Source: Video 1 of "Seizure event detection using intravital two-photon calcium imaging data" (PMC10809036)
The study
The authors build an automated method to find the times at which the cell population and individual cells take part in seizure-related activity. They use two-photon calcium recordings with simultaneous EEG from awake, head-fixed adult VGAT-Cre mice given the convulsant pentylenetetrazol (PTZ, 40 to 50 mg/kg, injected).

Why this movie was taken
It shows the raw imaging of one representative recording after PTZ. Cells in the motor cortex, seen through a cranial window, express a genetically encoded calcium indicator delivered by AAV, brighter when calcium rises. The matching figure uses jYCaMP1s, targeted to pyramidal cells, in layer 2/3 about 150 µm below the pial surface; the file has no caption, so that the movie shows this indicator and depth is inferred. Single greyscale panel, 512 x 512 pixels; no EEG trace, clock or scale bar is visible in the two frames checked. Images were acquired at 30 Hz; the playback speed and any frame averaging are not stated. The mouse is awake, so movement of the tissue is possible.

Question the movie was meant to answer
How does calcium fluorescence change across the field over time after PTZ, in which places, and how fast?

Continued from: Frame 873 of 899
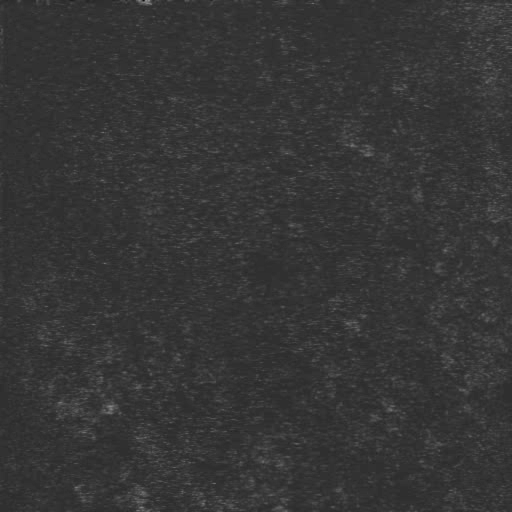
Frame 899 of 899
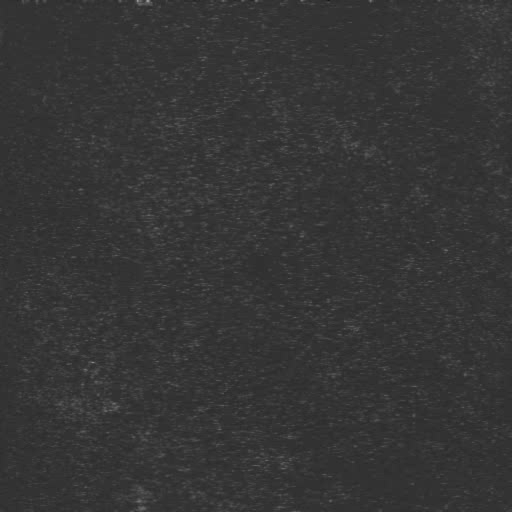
The cortical network ends the recording quiet, with neuropil calcium at or slightly below its level between the early bursts and the last somata still unloading. Over these 26 frames (0.9 s at 30 Hz) the remaining soma-sized patches dim together in place, on the far side as well as in the cluster. They are hard to see in single frames by 895 to 899, but faint rings remain across the field when the last frames are considered together, most clearly the long-lived cells of the cluster. At the start the reverse held: fine processes stood out and somata were barely detectable. The fine points have not returned, so spontaneous activity in those processes is still depressed or too weak to see.

No mass discharge has occurred since the wave left, about 445 frames (15 s at 30 Hz). Before the seizure bursts came every 48 to 66 frames, so the network's excitability is probably still reduced although PTZ has presumably not cleared. The slow, local order of recovery favours restored calcium and ion balance over uniform optical loss. With fluorescence this low, sparse firing could go undetected, and only EEG could show whether the cortex is electrically silent.

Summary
Pyramidal cells in motor cortex excite one another, and GABA-A inhibition normally keeps that excitation local. PTZ blocks the GABA-A receptor, and the indicator (probably jYCaMP1s) reports the calcium that enters as cells fire. Times assume 30 Hz playback, but the true times are probably longer: the bursts halved in about 3 to 5 frames (0.1 to 0.17 s), too fast for a slow indicator.

The network began mostly quiet, with calcium transients in fine processes. Four mass discharges filled the neuropil at once, starting at about frames 36, 102, 150 and 202 (1.2, 3.4, 5.0 and 6.7 s). Somata lit later than neuropil. The first three faded within about 20 frames. After the fourth, the field re-ignited at 217 to 223 (7.3 s) and dozens of somata loaded with calcium, probably a seizure. Its signal declined slowly, became jerky from about 335 and collapsed at 389 to 401 (13 s). A straight front of much higher calcium then crossed the field from 401 to about 454 (13.4 to 15.1 s), probably a spreading depolarisation. Calcium stayed raised and smooth for hundreds of frames, and the neuropil returned to its quiet level region by region between about 700 and 870 (23 to 29 s), somata last.

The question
The movie answers this at the level of frames. The early calcium rises covered nearly the whole neuropil within two to four frames, with no visible starting point, and cleared in about 20. The seizure-like rise took about four to six frames and showed first at the far edge, beyond the central gap, before reaching the cluster. The later wave started at the cluster's corner and moved the other way, at a steady 0.7 soma diameters per frame, taking some 54 frames to cross. Its crest was two to three times the seizure's height. Recovery was slowest of all and patchy: the other bright region first, then the cluster, then the far edge. Tissue movement was small. Part of the darkness ahead of the wave is detector baseline. Unknown playback rate and scale leave speeds in mm uncertain, and without EEG the seizure and the depolarisation are inferred.

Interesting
1. A slow wave followed the collapse of seizure-like activity, not its start, and left raised, smooth calcium. In awake rats, brief PTZ seizures end with spreading depolarisation, within 20 to 40 s of seizure onset (PMC13607438); here the delay is 184 frames (6 s at 30 Hz). Slower true timing would bring delay, speed and burst decay into line together. Confidence is moderate to high that a wave crossed, moderate that it was spreading depolarisation. The acquisition clock and DC-coupled recording would decide.

2. The fourth discharge came after an interval like the previous one (about 50 frames), yet somata stayed lit and the field re-ignited some 15 frames later, this time from one side. The restraint that ends a burst may fail once enough cell bodies are loaded, or a seizure may have arrived from elsewhere. Confidence is low, with one transition. Repeated recordings with wide-field imaging and interneuron imaging could test it.

3. Neuropil and somata behave differently. Neuropil leads each discharge and clears first, while many somata are unmasked as neuropil recovers (about 800 to 850) and are the last to return to rest. Three fine points also lit together repeatedly before each burst (17 to 35, 95 to 101, 127 to 141, 189 to 199), perhaps branches of one neuron. I am confident of both patterns, but not that the points trigger anything. Tracing the cell and stimulating it selectively would test that.

